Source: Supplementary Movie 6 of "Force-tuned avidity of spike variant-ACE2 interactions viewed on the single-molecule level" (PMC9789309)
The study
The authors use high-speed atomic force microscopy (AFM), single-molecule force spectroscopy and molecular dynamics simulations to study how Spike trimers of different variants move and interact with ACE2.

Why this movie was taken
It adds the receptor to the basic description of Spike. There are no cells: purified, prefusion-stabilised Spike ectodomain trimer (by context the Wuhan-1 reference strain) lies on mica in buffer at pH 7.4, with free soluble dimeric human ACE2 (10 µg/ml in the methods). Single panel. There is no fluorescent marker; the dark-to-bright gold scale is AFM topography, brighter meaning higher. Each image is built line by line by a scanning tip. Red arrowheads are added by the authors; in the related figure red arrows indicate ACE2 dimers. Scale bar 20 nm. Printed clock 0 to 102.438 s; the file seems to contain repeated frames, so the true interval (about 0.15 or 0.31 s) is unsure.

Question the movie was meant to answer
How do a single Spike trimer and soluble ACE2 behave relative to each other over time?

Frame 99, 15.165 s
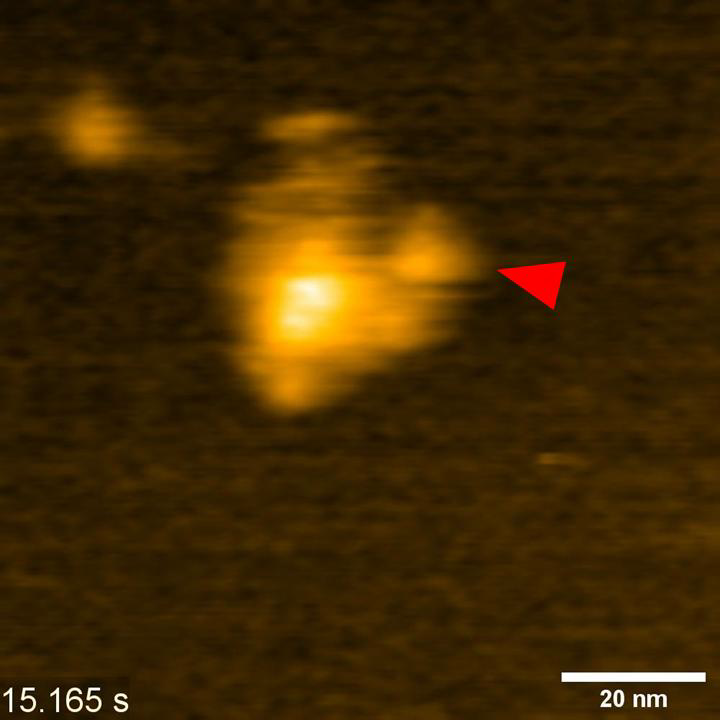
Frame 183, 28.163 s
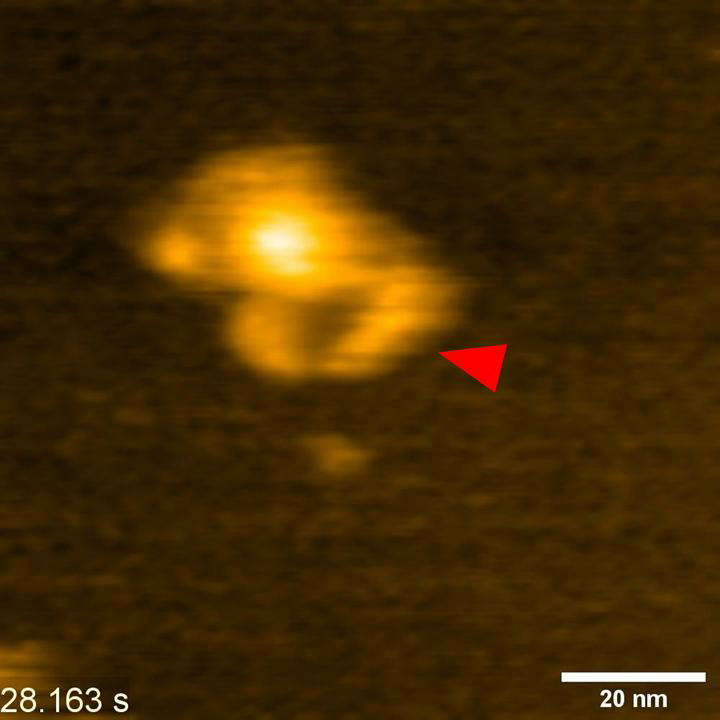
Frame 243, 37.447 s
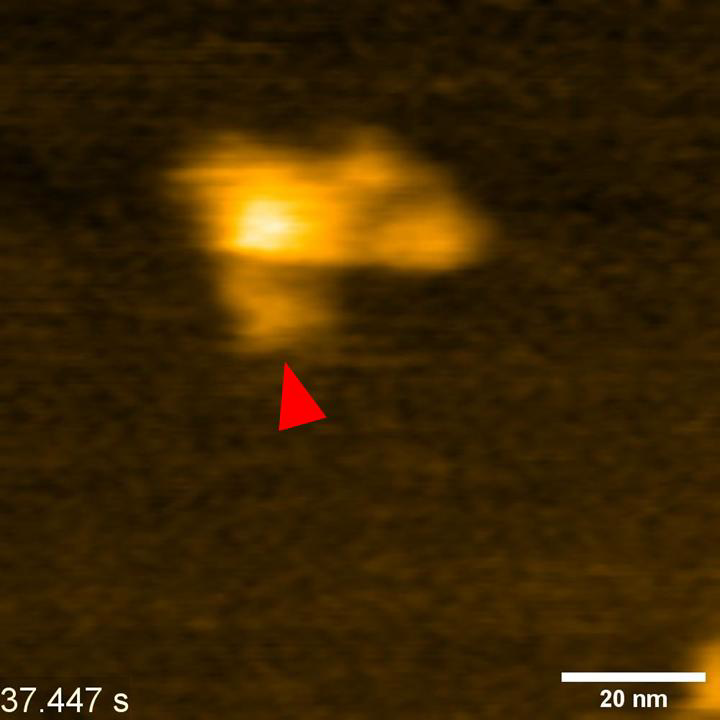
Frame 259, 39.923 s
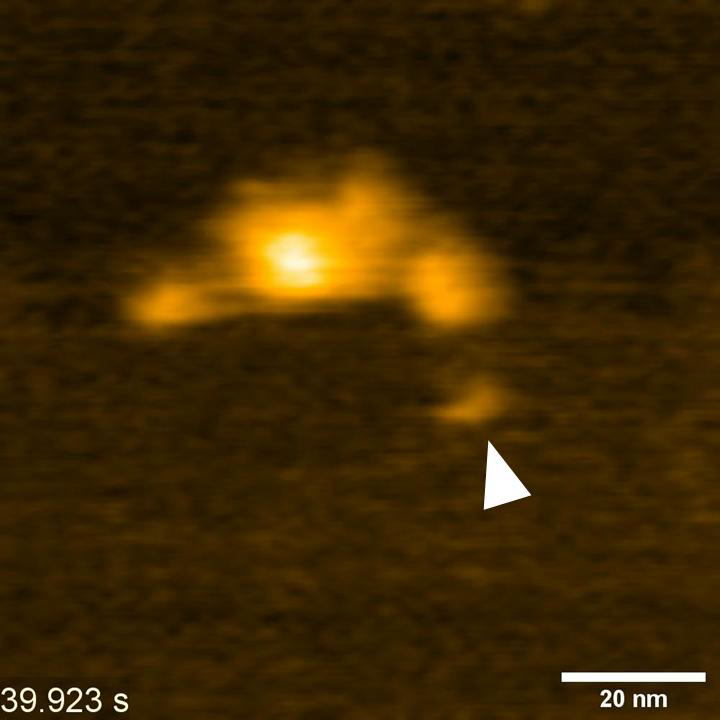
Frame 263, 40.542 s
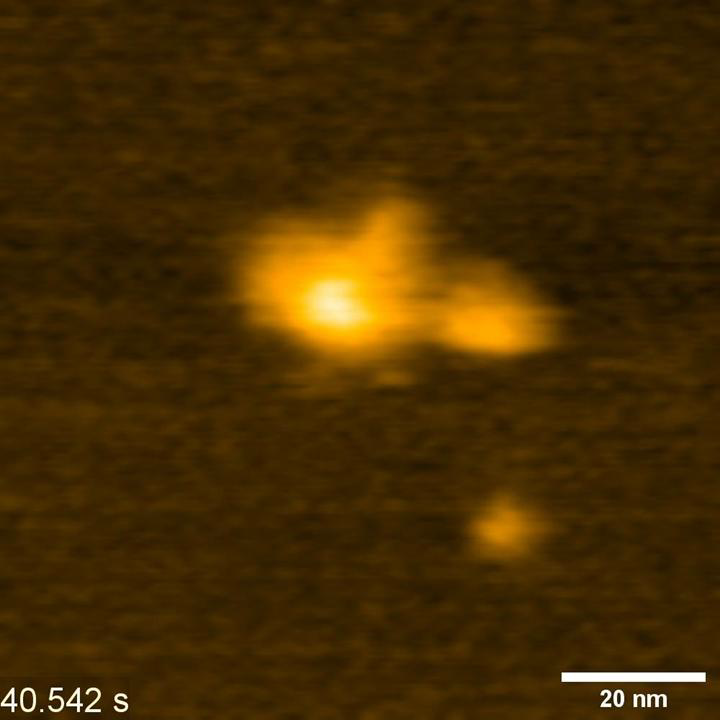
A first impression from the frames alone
Free particles look like single beads, while attached receptor often looks like two beads. Seen: the unattached particles at 14.546-15.165, 40.542 and 49.517 s are each one compact bead about 10 nm wide, roughly the size of one bead in the terminal pairs. The attached masses at 32.186, 55.706 and 102.438 s show two beads 10-11 nm apart. If a dimeric ACE2 lying flat resolves into two beads, free dimers should often do so too. Inference: the free particles may be monomers or dimers standing on end. Alternatively, the beads on Spike may not be the two halves of one dimer but an S1 domain or RBD carrying one ACE2, or two neighbouring molecules. This bears on the stoichiometry and valency of binding, and the notes do not make this comparison.

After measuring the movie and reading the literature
Loose particles look like single beads
In one AFM movie of a Spike trimer with its receptor, loose surface particles usually look like one compact bead (54 of 65 sightings) while Spike's arms often end in two, but Spike filmed without receptor also shows two-bead arms, so bead number alone does not reveal a receptor dimer.

The tests that would decide this, ACE2 alone, a monomeric ACE2 and empty mica with raw heights, are not available. What follows concerns bead shape, not protein identity.

A Spike trimer lies on mica while soluble ACE2, supplied as a dimer, comes and goes. The first reader noticed that free particles look like one bead, whereas masses on Spike often look like two.

The observation holds in this movie. Compact unattached particles were single in 54 of 65 detections; the two best-followed ones were single in 8/8 and 13/13 frames, 7.5 and 7.0 nm wide at half height. A fainter group was single in 11/13. These are few molecules seen repeatedly. Spike-side masses that segmented alone were two-bead in 4 of 6 cases, with two to three times the volume; one pair-sized mass, in frame 101, showed a single elongated maximum. Clear pairs are mostly 10-11 nm apart, one 6.8 nm. Free particles are also mostly single in Movies 11 and 12, though up to 35% of those in Movie 11 are not under a loose filter.

The contrast means less than it seems. In two movies of Spike without receptor, arms also end in beads, and radial two-bead arms occur in 13/85 and 27/77 sampled frames, against 31/83 with ACE2. So two beads are not specific to an ACE2 dimer. The comparison cuts both ways: the ACE2 movie has more than twice the rate of Movie 1, and the widest spacing (9.4 against 8.0 and 8.4 nm), so ACE2 may produce part of them. In the one detachment I followed, frames 257-263, the outer bead leaves as one compact particle and the inner stays at unchanged height. I favour an inner Spike domain carrying one outer ACE2 particle, the first reader's second alternative, at about 45%. This is inferred.

The paper marks single and double ends alike as ACE2 dimers and pairs a two-lobed end with a model of one ACE2. I found no analysis of free particles in the passages, Figs. 2 and 4, Supplementary Fig. 15 or the supplement text. The nearest result, by mass photometry, is that neck-containing ACE2 is a monomer-dimer mixture near 10 nM. At about 90-100 nM here dimers should be common, so either a dimer looks compact or many surface particles are monomers. An overlay of two free beads favours the latter, but was not re-blurred and overstates resolution.

This is a caution about assigning beads, not a new binding mode.

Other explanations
1. Two beads are the halves of one ACE2 dimer; free particles are monomers or split dimers: about 25%. For: collectrin-containing ACE2; pair volume two to three times that of a free bead; neck-containing ACE2 is a monomer-dimer mixture at 10 nM, near the Kd (PMC9680610). Against: 10 µg/ml is roughly 90-100 nM in monomers (my estimate), where dimers should be common; Spike alone also makes pairs.
2. The free bead is a whole dimer seen as compact (end-on, or lobes merged by tip and filter), and the outer bead is a whole dimer: about 20%. For: images were Gaussian-filtered; frame 101 shows a pair-sized mass with one maximum; bright Movie 11 particles 12.1 nm wide are single in 25/29. Against: overlaying two copies of A or B at 6-10 nm gives two maxima and larger volume, but the overlay was not re-blurred and reports two even at 4 nm, so it overstates resolution and is weak evidence.
3. Free beads are shed Spike fragments or contaminants: about 10%. Mass photometry finds Spike subunits in less stabilised preparations. Not testable here.
4. Scan blur or selection of clear pairs: contributes to the free detections with more than one maximum and to frame 35; it does not explain A and B, stable for 8 and 13 frames.

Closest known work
Nearest opened: PMC9680610 (passages): mass photometry; ACE2 with neck is monomers and dimers at 10 nM, near the Kd; dimeric ACE2 binds 2P Spike once or twice. Same valency question, by mass in solution. Left as new: only the AFM bead-number comparison between free and attached particles, and the Spike-only control for it.
PMC9789309 (source, opened): labels arms as ACE2 dimers; comparison with free particles not found.
PMC11459207 (opened, passages): Spike with dimeric and monomeric ACE2; intra-Spike bivalency judged unlikely to contribute much. No bead number.
PMC13528683 (opened, passages): high-speed AFM of ten Spikes and ACE2 engagement; no such comparison in the passages returned, not read in full.
PMC10103161, PMC13181760, PMC7164635: abstract openings only (ACE2 dimerisation by native MS; stoichiometry by mass photometry; full-length ACE2 dimer structure).

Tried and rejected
First reach and peak-pair script gave no output, probably timed out; rerun at lower resolution on a subset. The loose pair count (48, 46 and 41% of frames for Movies 6, 1 and 5) mixes neighbouring arms; the radial count of a check is used, and it shows the difference from Movie 1 that the loose one hides. Absolute mass from volume: rejected (autoscaled, thresholded, tip-broadened). Two scripts crashed at the end; missing numbers recomputed in checks. Movie 11 as a no-ACE2 control: rejected because Fig. 4's second row is N234Q in free ACE2. Movie 11 results against uniform single beads: dim particles have more than one maximum in 20/80, bright in 4/29, and 35% of 140 with a looser shape filter. Movie 12 particles are larger (median about 15 x 13 nm), so only bead number was compared. The volume cutoff of 30 that separates free from Spike-side masses was chosen by me after seeing the data.

